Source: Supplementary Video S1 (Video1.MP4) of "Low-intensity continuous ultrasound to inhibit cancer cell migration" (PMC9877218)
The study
The authors grow human pancreatic cancer cells (PANC-1) as confluent monolayers, scratch them with a pipette tip (gap about 400 µm), add TGF-β, and film the wounds in bright field inside an incubator. Some wells first receive one exposure to continuous ultrasound at about 1 MHz.

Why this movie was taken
It puts two wound assays side by side for comparison. Labels in the frames read "Without LICUs treatment" (upper panel) and "After 20min-LICUs treatment" (lower panel); the paper's text gives the opposite order, so the labels are followed here. Colours laid over the cells are computed from their displacement, not fluorescent markers: red is motion to the right, green to the left, blue vertical, yellow stagnant. The text says the movies cover 48 h; the methods give imaging every 10 min (elsewhere every 2 h). No clock or scale bar is visible in the frames supplied. Whether the cells were serum-starved is not stated.

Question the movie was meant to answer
How do cells on the two sides of a scratch move over time, with and without prior ultrasound exposure?

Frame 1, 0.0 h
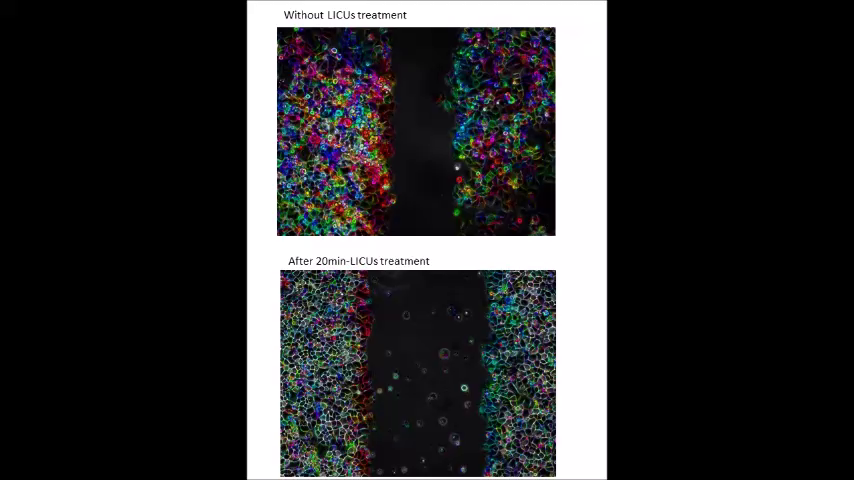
PANC-1 cells, a human pancreatic ductal carcinoma line, form the sheets on either side of each scratch. In wounded epithelial sheets generally, cells that lose neighbours on one side extend Rac-driven lamellipodia into the free space, and followers are drawn along through cell-cell junctions and relieved crowding. TGF-β, added here, is known to push PANC-1 toward a mesenchymal state with weaker junctions and more individual motility. The experiment asks whether one earlier ultrasound exposure, probably acting on the cytoskeleton, adhesions or mechanosensitive channels, alters this advance.

Both wounds are open, and the margin cells already respond: the displacement code marks the front rows on both sides as moving mainly into the gap, with a vertical component on the untreated right side. Behind the untreated margin, cells move in mixed directions, so deeper motion is poorly coordinated, and the right sheet has thin patches. The treated sheets are tightly packed cobblestones with little coded motion behind the margin, suggesting crowding or intact junctions restrain them. Rounded bodies in the treated gap are probably detached cells or scratch debris.

The wounds are not matched: the untreated gap is about half as wide as displayed, and density differs. Differences at this point therefore cannot be assigned to ultrasound.

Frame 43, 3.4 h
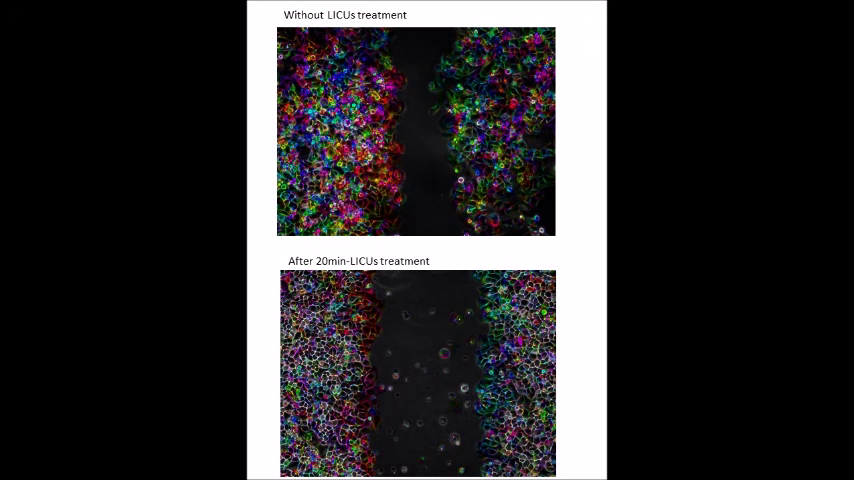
Both wounds have begun to close, and cell spreading and crawling probably drive this: PANC-1 cells take about two days to double, too slow for division to add much in 3.4 h. Margin cells have become broader, flatter and fainter than those behind them, as expected when lamellipodia pull cells onto free substrate. The fronts advance unevenly. In the middle and lower untreated wound the denser left front, now scalloped into rounded bulges, has moved roughly two to three times as far as the right front, perhaps because crowding behind it favours outward movement or because junctions transmit pull. On the right, the upper part leads while the thin lower part lags.

In the treated sheets, gap-directed motion has spread from the outermost cells to a few rows behind, suggesting that followers are recruited through junctions or released crowding. Both treated fronts contribute about equally, and deeper cells remain packed cobblestones. The rounded bodies in that gap mostly stay in place, supporting the earlier view that they are not migrating cells.

The two gaps narrow by similar displayed amounts; the untreated gap shrinks proportionally more largely because it started narrower. No ultrasound effect is evident yet.

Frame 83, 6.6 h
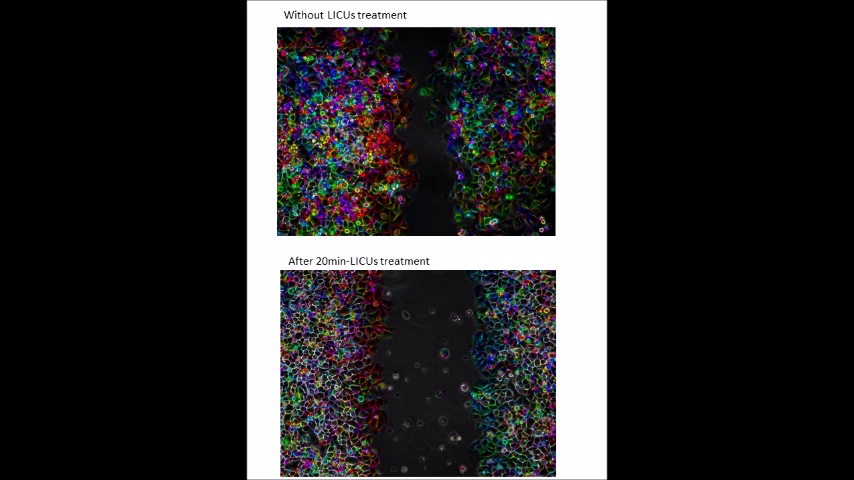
Both wounds keep closing by crawling, but the untreated one does so from one side: its left front advances along the whole wound while most of the right front stands still. Left cells several rows deep also move gapward behind the lower bulges, so followers there join the advance as a local group, helped by junctions or by crowding in this denser sheet. The exception on the right is a small set of leaders in the upper margin, which have pushed farther with dark spaces opening behind them, the foremost now almost meeting a bulge of the left sheet. They are probably loosening their junctions, which would fit TGF-β-driven scattering, though thin, faint processes could still connect them.

The treated fronts stay more continuous and advance about equally from both sides, with gapward motion in the outer rows. Deeper cells show more displacement in mixed directions, probably small rearrangements within the packed sheet rather than coordinated flow.

Away from the near-contact, both gaps narrow by similar amounts, so ultrasound still shows no clear effect on advance.

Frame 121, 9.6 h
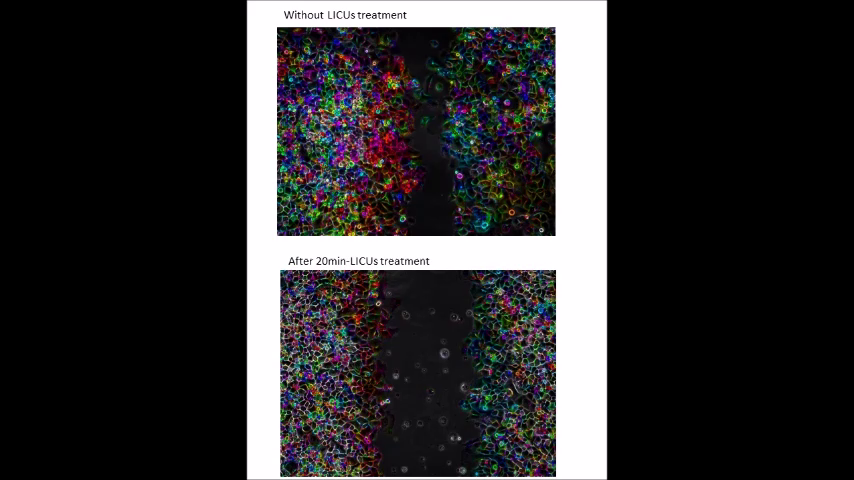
The untreated sheets make their first contact across the upper wound at about 8-9 h, when the detached leaders from the right and a protruding part of the left margin meet. One leader has flattened into a broad, rounded cell with a central body, and another lies nearly isolated just below, supporting junction loosening at this edge. TGF-β could contribute, as could low local density; in other work it makes PANC-1 cells spindle-shaped and lowers E-cadherin (PMC3638595). The middle of the right margin has advanced somewhat; the lower part still lags.

The untreated left front remains the main engine: since the start it has moved about three times as far as the right, and the gapward patch behind its bulges has persisted for three hours, so followers there move as a durable local group, probably coupled by junctions and relieved crowding.

The treated fronts have slowed, narrowing their gap by about half as much as in the previous interval, and become more jagged, with the right edge reaching a rounded body formerly in the gap. Gapward motion on the left is less uniform. The earlier contact in the untreated wound largely reflects its narrower start, dense left sheet and scattered leaders, so it does not show that ultrasound slowed migration.

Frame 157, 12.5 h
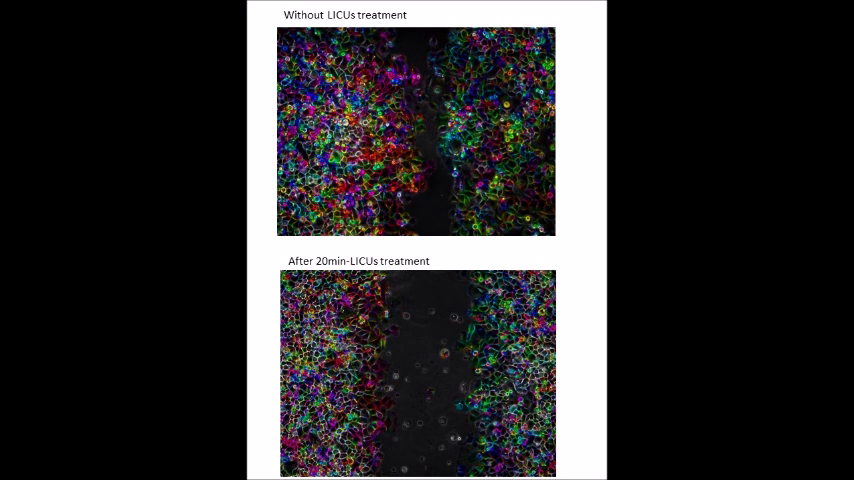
The first contact in the untreated wound has not set off rapid closure along its whole length. The flattened right-hand leader has stayed almost in place since reaching the opposite margin, while the left sheet has moved up to it. Contact inhibition of locomotion could explain this stall, as could firm spreading. The nearly isolated cell below has drifted left and now lies against the left margin, so scattered cells are joining the opposing front.

The upper and middle gap each narrow by about a third: the right-hand cells at mid-height now push gapward as a cluster while the left bulge advances. Behind that bulge, the moving patch became a band reaching deeper into the sheet, then weakened, so recruitment of followers is probably transient. The lowest gap narrows much less, by about a tenth, almost all of it from the left.

The treated fronts now only creep forward, at less than half their rate in the first hours, with more gapward motion in the rows behind the left margin and a few protruding cells on the right. Their free edge is still intact, so contact between fronts cannot explain this slowing. Crawling continues in both wounds, without a clear ultrasound effect.

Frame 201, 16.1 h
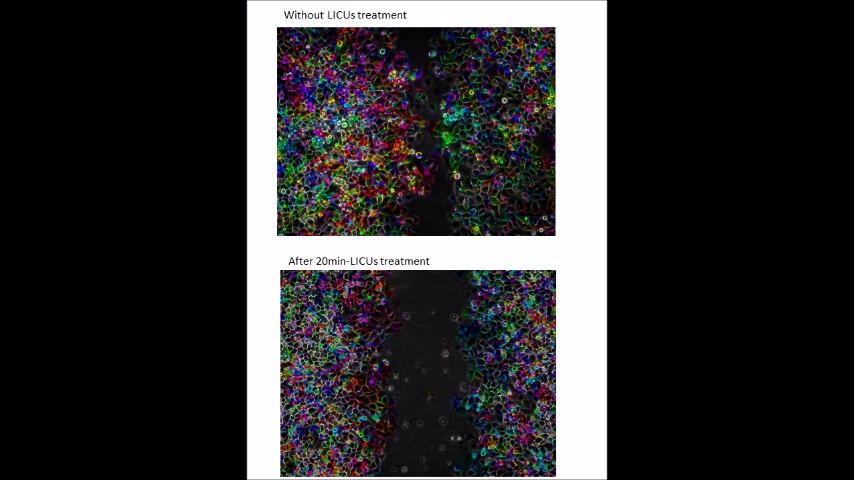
The untreated wound is being bridged at mid-height: the left bulge and the cluster of cells opposite kept crawling toward each other until their edges appeared to meet, with the right cluster's gapward motion strongest late in the interval. The single wound is now splitting into pockets, and the leftward-drifted cells above help fill the upper one. The lower gap is narrowing slowly, mostly from its left side. A small opening deep in the left sheet also seems to narrow, so cells spread into local free space there, not just into the scratch.

One bright, rounded cell at the right margin has stayed round since the movie began, about 16 h. That is too long for ordinary mitosis and suggests poor adhesion or death.

The treated fronts advance on both sides, with bulges forming at the upper left and along the right, so protruding groups now pace this wound too. Its gap narrows by slightly less than the untreated lower gap, the only untreated stretch with comparable free edge. With contacts now limiting the untreated fronts, remaining open area compares migration even less fairly.

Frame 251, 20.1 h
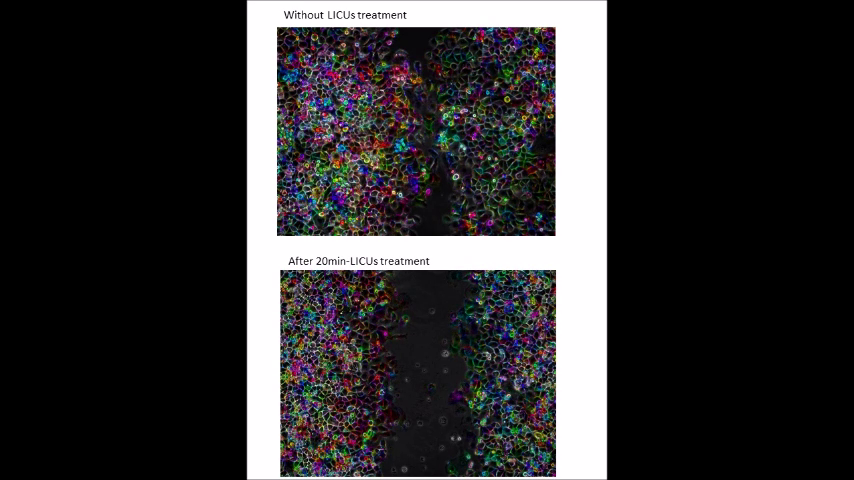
The untreated cells are turning a narrow bridge into a broader seam, and their drive into the gap fades as free edge runs out. Left cells beside the middle and lower gap moved gapward in a strong local burst around 17-18 h, then lost that shared direction by 20 h. The facing right cluster changed from gapward motion to vertical and partly backward motion at about 18-19 h, then became mixed. Contact inhibition of locomotion could explain this, as could pushing from the left sheet. Seam cells remain faint and stretched, some along the wound, so they are probably well spread and not yet packed. Open pockets persist above and below. The rounded right-margin cell is still round, further weakening a mitotic explanation.

The treated fronts still have free space and creep forward, most clearly in the upper and middle wound, where a slender cell now reaches out from the left margin. Several rounded bodies near the margins are no longer distinct, probably overrun or dislodged. The tip of the right mid-height bulge barely advances, so neighbouring cells are filling in around it. No ultrasound effect can be isolated.

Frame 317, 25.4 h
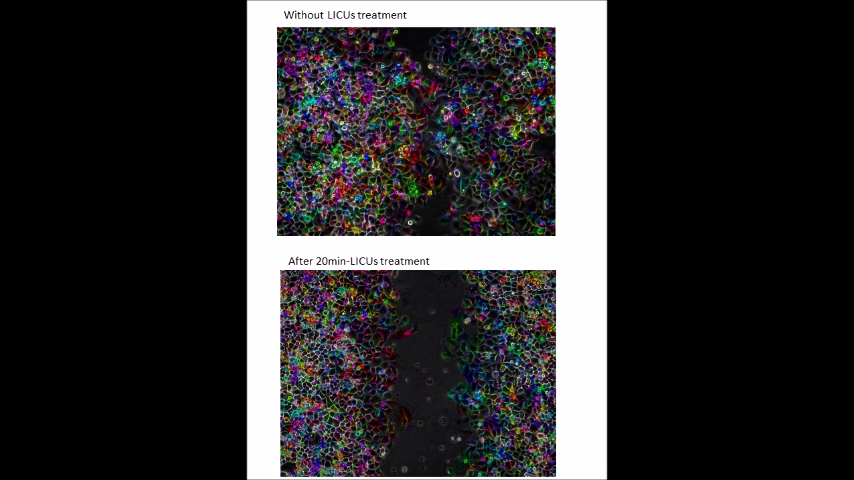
The untreated left sheet is now closing the lower pocket from its upper end, like a zipper: cells below the bridge spread and crawl rightward until they almost reach the opposite margin, while the lowest opening narrows much less. Renewed gapward motion beside the seam shows that its earlier fading was only a pause where free edge remains. A compact clump of small cells behind this front is nearly stagnant, then shifts slightly backward while its neighbours move gapward, so followers there are not fully coupled. The upper pocket barely changes, and the round right-margin cell still has not spread.

In the treated wound, leaders now set the pace. The slender left cell moves farther out, a broad fan-shaped cell protrudes below it, probably on a large lamellipodium, and two right-hand groups push gapward, including the formerly slow mid-height bulge. The upper one has overrun rounded bodies.

At about half a doubling time, division may add to crowding. Unequal free edge still prevents attribution to ultrasound.

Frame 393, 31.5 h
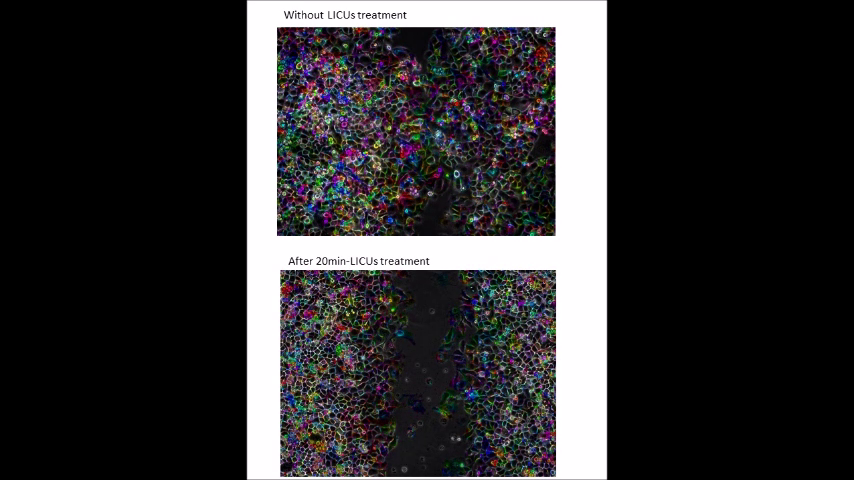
A division becomes visible at the treated left margin: the cell just above the slender leader rounds up at about 26 h, is two adjacent bodies by about 27.3 h and has flattened again by 29 h. Division is therefore adding cells at this edge, although crawling still does most of the closing. Beside it, the slender leader swings and withdraws its long process, loses gapward direction at about 28 h, and its body slides back toward the sheet while a new process extends, so leadership is not permanent.

Lower down, the fan-shaped left cell has crawled farther out and slightly upward, leaving bare substrate behind it, while the right mid-height bulge comes toward it; only a narrow space separates them. A smaller body beside the fan became distinct by about 28 h; it could be a second migrating cell or a daughter, but no division is resolved there. Weakened junctions, perhaps from TGF-β, would explain the fan's separation, although the sheets behind remain continuous.

In the untreated wound, the seam consolidates but the lower pocket barely shrinks. Gapward motion behind the seam gives way at about 28-30 h to stagnant and partly backward motion, as expected if contact and crowding limit crawling. The upper pocket persists, and the round right-margin cell still does not spread. Scattering now appears in both wells, so it is no clear ultrasound signature.

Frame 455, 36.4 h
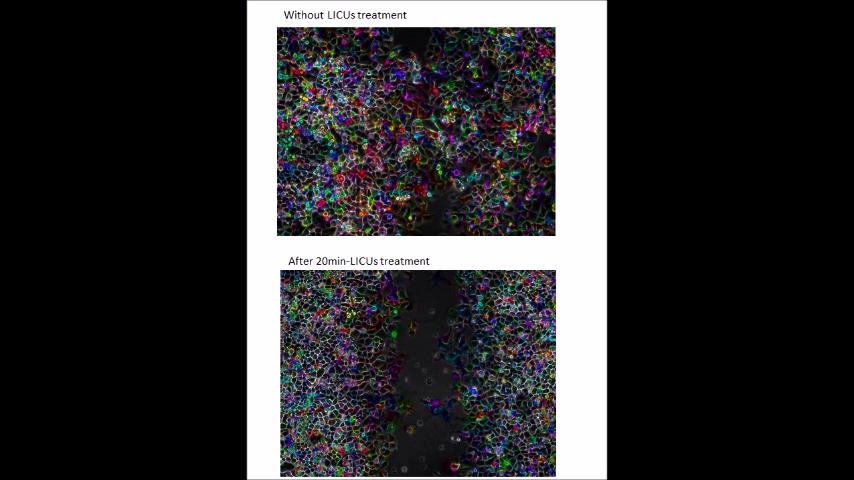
The treated wound's leaders lose their lead, so closure is not simple sheet flow. The fan-shaped scout never crosses: from about 32 h it repolarises and draws back, and by 35 h it lies at the left margin with only a thin process still pointing into the gap. The right mid-height bulge instead sends out a small elongated cell and then gathers into a compact cluster tethered to its own sheet, leaving bare substrate between the two. Contact inhibition through fine processes could have turned the scout, but no contact is resolved; tension in its rear attachment is another explanation.

Higher up, the slender cell crawls back alongside the cells that flattened after the division at 27 h, and they move out together at 32-34 h. At about 34.7 h the outer body separates and stays free in the gap, while the slender cell retreats to the margin. The free body is thus probably one or both daughters, parted from a neighbour, not a product of a new division.

In the untreated wound, cells beside the lower pocket make another gapward burst at about 32-34 h, then move in mixed directions, while the pocket narrows only slightly. A second gapward patch forms behind the upper seam, where elongated cells bridge the former gap, so contact has not abolished motility. The round right-margin cell looks smaller and remains unspread, favouring poor adhesion or death. The wider start of the treated gap still confounds any ultrasound effect.

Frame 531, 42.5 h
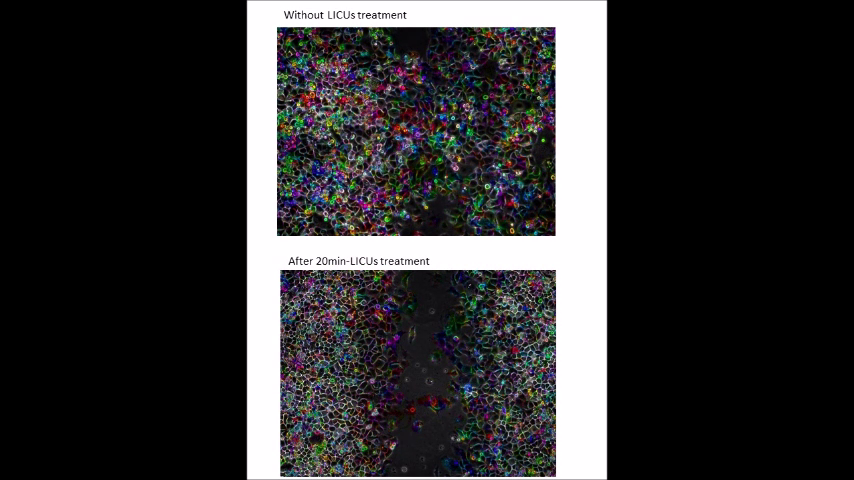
The treated wound is briefly almost bridged at mid-height by one stretched strand of cells, which then withdraws. The cluster from the right bulge extends a thin process leftward from about 39 h until it reaches, or nearly reaches, the left margin at 39-40.4 h, then shifts back rightward by 42.5 h. Lamellipodia and tension from attached neighbours probably compete for its direction. At its target, what is probably the retreated scout becomes star-shaped at 37-38 h, rounds up abruptly at about 38.2 h and is still round at 42.5 h. Mitotic entry would explain the rounding, but no division follows in these four hours, so a delayed mitosis or weakened adhesion is also possible.

Higher up, the free body has become a slender spindle, so it is probably live and attached rather than debris. Cells at the upper left and along the upper right margin also narrow the gap.

In the untreated wound, rightward motion strengthens modestly within the seam at about 40-41 h, then breaks up. The lower pocket keeps nearly the same area, and the upper pocket persists. The right-margin cell that had been round since the start breaks into small fragments at about 37.6 h, which favours death over mitosis; a bright body occupies the same place from about 39 h and may be its remnant or another cell. Unequal starting gaps still prevent attribution to ultrasound.

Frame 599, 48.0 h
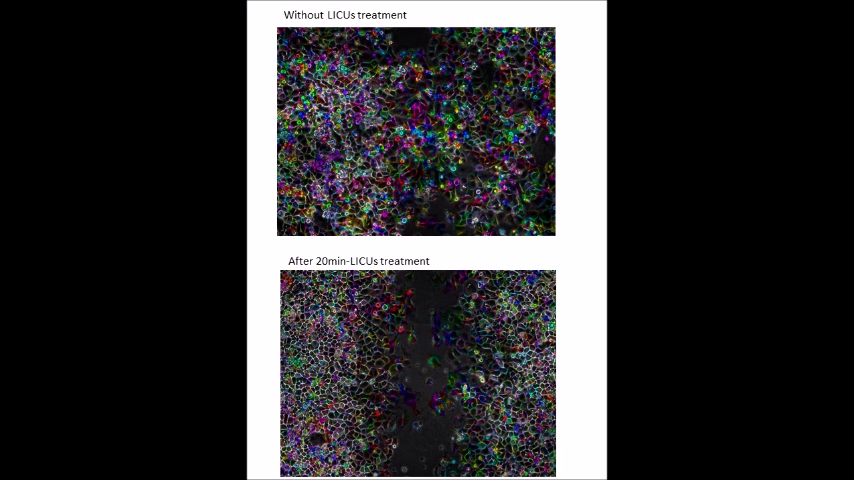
By 48 h the untreated wound is mostly a continuous, poorly coordinated sheet, while the treated one remains open and advances by local crawling. In the untreated lower pocket, left-side cells spread gapward and narrow the opening by roughly a fifth; the upper pocket barely shrinks. Meanwhile a bare patch several cell rows inside the right sheet grows to nearly twice its area, so cells there probably pull apart or are lost faster than others fill the space. A smaller opening in the treated left sheet also grows, so such gaps are not unique to the untreated well. Many rounded cells dot the untreated seam, but division and death cannot be separated there.

In the treated wound, a cell in the upper right margin that rounded at about 41.7 h becomes two adjacent bodies at about 44.6 h and flattens by 46 h, a second visible division at a free edge. The round cell at the left margin behaves differently: after about eight hours it re-spreads at about 46.3 h and sends a process into the gap without a resolved division, so it was alive and had only lost its spread shape. The cluster opposite stays compact, and a narrow gap still separates them. Higher up, the left margin catches up with the spindle cell, and a slender cell extends from the right.

Ultrasound neither clearly accelerates nor slows migration: starting width and density differ, and there is one wound per condition.

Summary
PANC-1 cells close a scratch mainly by crawling: margin cells spread onto bare substrate, and followers join in temporary local groups, probably through junctions and relieved crowding. From 0 to 10 h both gaps narrowed by similar displayed amounts, but the untreated one closed mostly from its dense left sheet, which moved about three times as far as the right; the treated fronts contributed equally. At about 8-9 h, leaders detached from the untreated right sheet met the left margin. By 16-20 h those sheets had bridged at mid-height, and gapward motion there became mixed, as contact inhibition or crowding would predict. Brief bursts returned near free edge, including at 32-34 h. At 48 h pockets remained above and below the seam.

The treated fronts stayed more continuous, slowed, then advanced through protruding cells from about 20 h. A fan-shaped scout separated by 31.5 h but drew back to its own margin by 35 h. A strand from the opposite side nearly bridged the gap at 39-40 h and withdrew. Two margin cells divided (about 27 and 45 h). At 48 h this wound was still open. TGF-β may have promoted scattering in both wells, but no well without it is shown.

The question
The movie partly answers how the two sides move: both send cells inward, unevenly and with transient coordination (6.6, 20.1 and 36.4 h). It does not answer whether ultrasound changes migration. The untreated wound is largely bridged and the treated one open at 48.0 h, which could suggest inhibition, but at 0.0 h the treated gap is about twice as wide and sheet density differs. Gap loss from 0.0 to 9.6 h is similar; later, untreated contacts make the fronts non-comparable. There is one wound per condition, no scale bar, and the paper's text reverses the panel order. The clock is also uncertain: the file holds about 200 distinct images, which at 10 min would span about 33 h, not 48 h. Replicates with matched gaps are needed.

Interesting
The treated gap loses about 22% of its starting width in the first 10 h, 12% in the next 10 h and about 10% over the last 16 h, although free edge remains. Weakening wound signals, depleted medium, or crowding and junctions behind the front could explain this. Confidence is high for the slowing, low for its cause. Medium renewal and removable-barrier gaps without cell injury would test it.

The untreated sheets are lopsided: left cells move gapward several rows deep, the thinner right sheet hardly at all. Crowding pressure or stronger coupling could cause this. Confidence is high for the asymmetry. Seeding the two sides at controlled densities, with traction imaging, would test it.

Leadership is temporary: in the treated wound the slender cell lost its lead at about 28 h, the scout turned back after 32 h, and the cluster's strand withdrew by 42.5 h. Protrusion may compete with tension from attached neighbours. Confidence is high for the reversals, low for their cause. Live Rac and E-cadherin reporters, or laser-cutting the attachment, would test it.

Bare patches enlarge inside the untreated right sheet and, smaller, in the treated left sheet by 48 h. Loosened junctions, contraction or cell loss could cause this; one untreated margin cell visibly fragmented at about 37.6 h. Nuclear tracking with a death dye and TGF-β receptor inhibition would separate these.

